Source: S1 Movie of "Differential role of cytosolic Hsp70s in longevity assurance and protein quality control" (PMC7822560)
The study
The authors work with budding yeast (Saccharomyces cerevisiae) and ask which tasks in protein quality control and ageing the cytosolic Hsp70 chaperones Ssa1, Ssa2 and Ssa4 can carry out. They compare wild-type cells with chaperone mutants, with and without heat stress.

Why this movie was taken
It is the wild-type (BY4741) reference for time-lapse films of several strains. The cells carry guk1-7-GFP (green), a misfolding protein used as a reporter for protein aggregates. Cells grown at 30°C were heat shocked at 42°C for 30 minutes, washed, placed on an agar pad and filmed at 30°C with a 100x objective on a fluorescence microscope. Single panel, GFP channel only; 12 frames, one every 10 minutes, from 10 to 120 minutes after the end of the heat shock (clock printed top left). Z-stacks of 10 images were taken at each time point; how they were combined for the movie is not stated. Time-lapse captures were corrected for bleaching and aligned. No scale bar is given.

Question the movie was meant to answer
How, if at all, do the distribution and intensity of guk1-7-GFP within wild-type cells change during recovery from heat shock?

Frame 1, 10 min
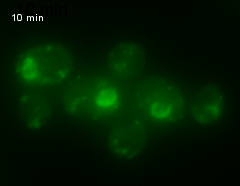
These budding yeast carry guk1-7-GFP, a heat-unstable guanylate kinase that is largely soluble at 30°C and misfolds at 42°C, so its GFP reports where the misfolded protein goes. From other work, sequestering chaperones such as Hsp42 and Btn2 help gather misfolded proteins into many small assemblies, though at 42°C foci of a different reporter formed without either (PMC10342647). Hsp40 and the cytosolic Hsp70s (Ssa1, Ssa2 and, after stress, induced Ssa4) then bind the aggregate surface and recruit the disaggregase Hsp104 (PMC5440654), which pulls out polypeptides for refolding or degradation. This wild-type film asks how far that clearance gets in two hours at 30°C, as the reference for Hsp70 mutants.

Ten minutes after the heat shock, the cells still hold much aggregated guk1-7-GFP: every cell has small foci or irregular clusters, many near the cortex, over a faint diffuse cytosolic pool. Three cells also concentrate reporter in one large body with a paler middle: a near-complete ring thicker on one side, an open cup, and a rounder mass with two bright lobes. In other guk1-7 cells shocked at 42°C, ring-shaped assemblies correspond to a nucleolar structure (PMC9636550), so these bodies are probably nuclear, though no marker here shows the nucleus. The other four cells have mainly scattered clusters, so the load or stage of sorting probably differs between cells. One frame cannot show whether foci are merging or dissolving.

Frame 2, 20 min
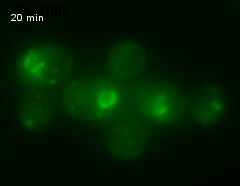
The cells are clearing their small peripheral aggregates first, while the large deposits persist. In these ten minutes distinct bright spots in the seven cells fall by about half: the uppermost cell loses its visible foci, the lowest keeps only two faint specks, and the cells with large bodies lose most of their cortical clusters. The cytosol between looks smoother and, in several cells, slightly brighter. This fits Hsp70 and Hsp104 releasing guk1-7-GFP into a soluble pool, from which other yeast reporters refold during recovery (PMC10342647). Bleach correction rescales brightness, so the diffuse signal here cannot separate refolding from degradation; the loss of foci is the stronger evidence.

Some foci may instead have merged: the rightmost cell and the lower-left cell each now have one dominant compact focus. The large bodies are rearranged but not reduced. The ring keeps its pale centre and its rim is more even, the cup has become an irregular, filled mass, and the third opens into a lobed, folded cluster. A persisting ring favours reporter held in one structure, probably the nucleolar assembly suggested above, rather than a loose heap of foci. Large deposits may dissolve more slowly because chaperones reach mainly their surface, or because those at the nucleus recruit less Hsp104, as reported for some guk1-7 aggregates (PMC9636550).

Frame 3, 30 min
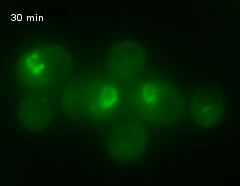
Clearance of small aggregates is nearly complete, and the guk1-7-GFP that remains aggregated is now almost entirely in the three large deposits. The lowest cell has lost its last specks. The lower-left cell has lost its dominant focus, leaving only faint spots near its edge, so that focus was probably not the start of a lasting inclusion, as I suggested. The cytosol in these cells stays smooth and slightly brighter than at 10 min, as expected if Hsp70–Hsp104 releases reporter, although bleach correction could add to that. In the rightmost cell, the compact cortical focus gives way to a dimmer short rod deeper inside, either the same aggregate shrinking and moving or a different one.

The large deposits are being remodelled without clear loss. The upper-left cell's cluster condenses into a cup with a separate spot at its rim. The ring keeps its pale centre but elongates and thins along one side, and the third body becomes hollow again, a cup, as it shifts from the cell centre toward one side. Such a shift could reflect the nucleus or another attached organelle moving, or the cell turning. The darker area beside it is probably the vacuole excluding the reporter.

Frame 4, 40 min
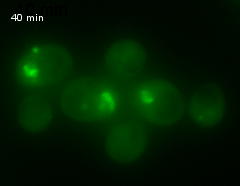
The three large deposits now draw into smaller areas, mostly by compaction, with little reporter lost so far. Each covers roughly 10–20% less area, but its total signal falls by only about an eighth, and the brightest parts of all three become brighter. The upper-left cell's cup contracts into a compact wedge near the cell edge. A bright focus now sits apart at the cortex, probably the spot that lay at the cup's rim, so this deposit may be splitting. The neighbouring cell's ring opens into a crescent, and the third body becomes smaller and more compact. Some Hsp70–Hsp104 extraction from exposed surfaces is probable, but rotation and tighter packing explain as much of the change.

The opening of the ring suggests that the structure holding it is coming apart or turning in view. In the rightmost cell, the rod is gone and only a faint speck remains near the cortex. Diffuse guk1-7-GFP is somewhat brighter than at 10 min in the uppermost, lowest and lower-left cells, which have lost nearly all their foci. That timing fits release from dissolved foci, though bleach correction could contribute and the signal cannot exclude degradation matched by new synthesis.

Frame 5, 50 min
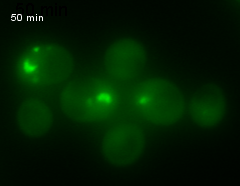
The three large deposits are now diverging, with compaction dominating in two and net loss more likely in the third. In the left-centre cell, the loose crescent draws together into a brighter, bean-shaped mass whose total signal does not fall, so its guk1-7-GFP has probably packed more tightly or turned in view rather than dissolved. The upper-left cell's wedge likewise becomes a sharper crescent with no loss of signal. The third cell's deposit shrinks to a small focus without brightening and loses perhaps a fifth to two fifths of its signal, which fits Hsp70–Hsp104 extraction outpacing any compaction. The cells therefore reach the dissolving stage at different times, perhaps because of deposit structure or chaperone supply.

Small aggregates persist mainly in the cells with the heaviest deposits. The upper-left cell keeps its cortical focus and shows two fainter spots, and its neighbour's weak spot now lies nearer the main mass. Those spots could be fragments, unmerged aggregates or material newly in focus. The rightmost cell's speck has almost faded, while the aggregate-free cells keep their diffuse reporter and have visibly enlarged since 10 min, so they are probably growing again.

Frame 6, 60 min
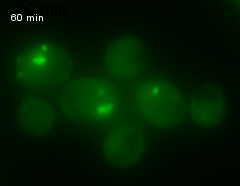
The three remaining deposits are losing guk1-7-GFP, and they also move within their cells. The left-centre cell's bean becomes a dimmer, two-lobed mass with at least a quarter less signal. The upper-left cell's crescent closes into a smaller oval and loses less, and the third cell keeps only a smaller focus. Diffuse reporter rises slightly around them, most clearly in the upper-left cell, which fits continued Hsp70–Hsp104 extraction into a soluble pool, although bleach correction, focus and glow from the deposit could contribute. The left-centre deposit's brightening at 50 min was therefore probably transient or orientation-dependent, not lasting compaction.

In the upper-left cell, the deposit moves away from the cortex while the satellite foci also shift; in its neighbour, the weak spot and main mass swing about each other by roughly a quarter turn. The deposits could be carried by moving organelles, or the cells could be turning. The satellites stay separate, so fusion is not evident. In the lowest cell, the rounded region that excludes reporter, probably the vacuole, stands out more clearly.

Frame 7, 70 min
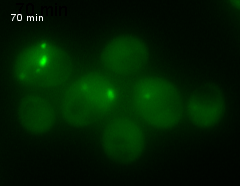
The large deposits keep eroding toward compact remnants, at different rates in each cell. In the third cell, the last focus loses about half its signal as it moves to another part of the cell edge, with no other aggregate there gaining signal, so net Hsp70–Hsp104 extraction is the likeliest cause. The left-centre cell's two-lobed mass becomes one smaller oval at the cortex, while the upper-left deposit narrows with only a small loss of total signal. Its brightest part reaches the display limit, so packing or orientation may account for much of that change.

The left-centre cell itself probably turned: its outline tilts, a darker vacuole-like region appears, and both deposits swing the same way. That favours cell turning for some of the earlier movement, although the widening gap between the deposits needs out-of-plane turning or independent motion too. In the upper-left cell, a faint spot now sits beside the main deposit, either a fragment or a satellite that has moved or come into focus. Diffuse guk1-7-GFP persists in all cells, so a soluble pool is maintained, although its fate cannot be read from brightness.

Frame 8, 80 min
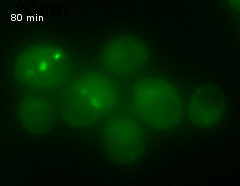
The third cell has now cleared its last visible guk1-7-GFP aggregate, so even a deposit that began as a large body can be dissolved by wild-type cells. The focus had been losing signal since 50 min, which makes completed Hsp70–Hsp104 extraction likelier than a shift out of focus. A slightly brighter, diffuse patch lies near its former position, perhaps newly released reporter, though it could equally be cytosol or nucleus beside the vacuole-like darker area.

The two remaining deposits also lose signal, the left-centre one sharply. Its oval becomes a dim, thin strip deeper inside with much less reporter, and the upper-left deposit becomes rounder and about a third weaker. The diffuse reporter in both cells rises, as expected if the lost material has become soluble. In the upper-left cell a cortical focus appears further along the periphery and brighter than before, by about two fifths. It may be the earlier satellite sharpened by focus, or two foci may have changed places or exchanged material. The main deposit barely moves, and the left-centre cell's weak spot also stays nearly in place. Aggregates moving independently, or cells turning out of plane, would explain this better than simple in-plane rotation.

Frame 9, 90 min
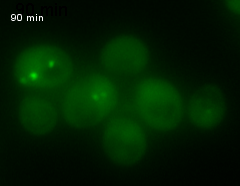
The upper-left cell still holds guk1-7-GFP in three separate aggregates, but they now move as a group. All three shift the same way by similar distances and keep their order, so they are probably carried by a shared organelle or by the cell turning. This weakens my 80 min preference for independent movement, at least here. A vacuole-like area excluding reporter now shows beside the former cortical focus, which has moved inward and dimmed, while the main deposit becomes slightly smaller but stays bright.

The left-centre cell continues to clear: its strip and weak spot are replaced by two small, dim foci lying close together. Which is which is unclear, but the total aggregated signal falls, as expected from continued Hsp70–Hsp104 extraction. The third cell stays free of foci, supporting true dissolution. The rightmost cell shows a faint inner speck, perhaps a remnant returning to focus. Diffuse reporter persists throughout, so soluble guk1-7-GFP is either kept or replaced by new synthesis.

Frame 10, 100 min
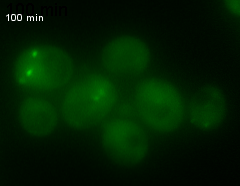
The last large-deposit remnants are still dissolving, and their movement no longer looks collective. In the upper-left cell, the satellite focus travels back to the cortex, the main deposit moves only slightly and the faint spot hardly at all. My 90 min idea of a group carried together therefore held for that interval at most. The satellite may be mobile or attached to a different structure, although a cell rolling out of plane would also move points at different depths unequally. The main deposit loses about a quarter of its signal and becomes narrower, consistent with continued Hsp70–Hsp104 extraction.

The left-centre cell's paired foci fade slightly and tilt relative to each other without fusing. The rightmost cell loses its inner speck but shows a small cortical focus and a fainter one nearby, either remnants moving into view or new aggregation. The other four cells stay free of foci and keep their diffuse reporter, so clearance there is holding. A faint, round, reporter-filled body becomes distinguishable between the left-centre, third and lowest cells. It is probably an emerging bud, so division may be resuming in some cells while neighbours still carry aggregates.

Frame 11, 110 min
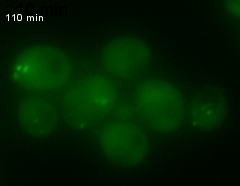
The upper-left cell goes on dissolving its main deposit, while small foci appear in three cells, so net clearance of foci across the group has stopped. In the upper-left cell the main deposit loses about another third of its signal and is now as faint as its satellite. The satellite has apparently travelled from its cortical position to beside the main deposit, while the other two shift much less. All three now crowd at one end of the cell but stay distinct, so they could be gathering toward a common site, or lining up as the cell or its organelles turn. Identities are uncertain across ten minutes.

The left-centre cell's dim pair swings toward a side-by-side position without fusing, and a small focus appears at the opposite cortex. The rightmost cell shows several inner specks plus a cortical focus, and the lower-left cell a faint speck. The three cells' outlines are about as sharp as before, so a change of focus is not clearly the cause. New aggregation, aggregates moving into view or remnants gathering into visible foci are all possible. The uppermost, third and lowest cells stay clear, with diffuse reporter retained. The round body between the cells is clearer, supporting a growing bud.

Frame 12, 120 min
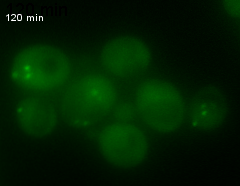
Two hours into recovery, these wild-type cells have dissolved most of their aggregated guk1-7-GFP, but small foci are now increasing in two of them. The rightmost cell's foci persist and all brighten. The lower-left cell's inner speck is replaced by a cortical focus, its brightest since 20 min. Persistence and brightening make these real aggregates, and limited re-aggregation is now at least as likely as a change of focus. From other work, guk1-7 aggregates to a small degree even at 30°C (PMC9636550), so newly made reporter could supply them. Three cells show no foci.

In the upper-left cell, two foci move inward and now lie side by side, while the dimmer one stays at the cortex, so the gathering I suggested at 110 min has not led to fusion. These foci hold nearly steady, so extraction there has slowed. The left-centre cell's inner pair has shifted, one partner almost fading, and two weak foci sit at the opposite cortex. The round body between the cells is still larger, and a second faint one adjoins the lowest cell, so buds are probably growing. Diffuse reporter endures in all cells, which shows a maintained soluble pool, but bleach correction and possible new synthesis prevent proof of refolding over degradation.

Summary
Heat unfolds guk1-7-GFP, and the yeast gather it into aggregates. From other work, Hsp70s with Hsp40 partners then recruit Hsp104 to extract it for refolding or degradation; no chaperone is labelled here. At 10 min all seven cells hold scattered, often cortical foci, and three also hold a large ring, cup or lobed deposit, probably the nucleolar assemblies reported for guk1-7 at 42°C (PMC9636550). Distinct bright spots fall from about 40 to 20 by 20 min and to fewer than 10 from 50 min. The large deposits mainly rearrange and compact until 40–50 min, then lose signal at different rates. One is gone by 80 min; the left-centre cell's is reduced to a dim pair by 90 min; the upper-left cell's survives as a small focus at 120 min. Aggregates move, but lasting fusion is never clear. Small foci appear from 100 min in the rightmost cell and from 110 min in two more, and brighten in two cells by 120 min. In the companion hsp104Δ film, foci and rings persist in undiminished number for two hours, so the wild-type loss is not an effect of filming and requires Hsp104.

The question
Wild-type cells shift guk1-7-GFP from many foci and large deposits into a mainly diffuse pool. Compare 10 min with 40 min for loss of small foci, and 40, 70 and 90 min for erosion of large deposits. At 120 min three cells lack visible foci and four retain a few. Aggregate brightness falls overall, with temporary brightening during compaction. Diffuse signal rises by roughly 15–25% in the three small cells that clear by 40 min, then changes little; it does not rise in the rightmost cell.

The movie answers the distribution question clearly for these seven cells, but intensity only partly. Bleach correction can hide loss of total reporter, so persistent diffuse signal does not argue against degradation. Stack handling is also unstated. The film cannot separate refolding from degradation plus synthesis, or show how Hsp70s act.

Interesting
1. The three cells that look largest at 10 min carry the large deposits. Size, replicative age or cell-cycle stage might set aggregate load or sorting. The pattern is clear, but seven cells make the link tentative. Bud-scar staining and size measurements across many cells would test it; a nucleolar marker would test the rings.

2. Small foci appear late in the rightmost, lower-left and left-centre cells, while cell outlines stay equally sharp. They could be resistant remnants or newly misfolded reporter. Foci also appear late in cleared or focus-free cells of the ssa1Δ ssa2Δ films, with and without extra SSA4, so this is not special to wild type; filming stress or low-level aggregation at 30°C could cause it. I am confident the foci are real, but not that they are new. Full z-stacks, an unfilmed control and cycloheximide would help separate these causes.

3. The lowest and uppermost cells enlarge in outline by roughly half, much of it by 50 min, and from 100 min a round body grows between three cells, with a second beside the lowest cell at 110–120 min. Growth therefore seems to resume before clearance finishes. I am fairly sure of growth and moderately sure these are buds, because similar bodies enlarge in the extra-SSA4 film; their mothers are unclear. A septin or bud-neck marker, filmed longer, would show whether buds inherit foci.

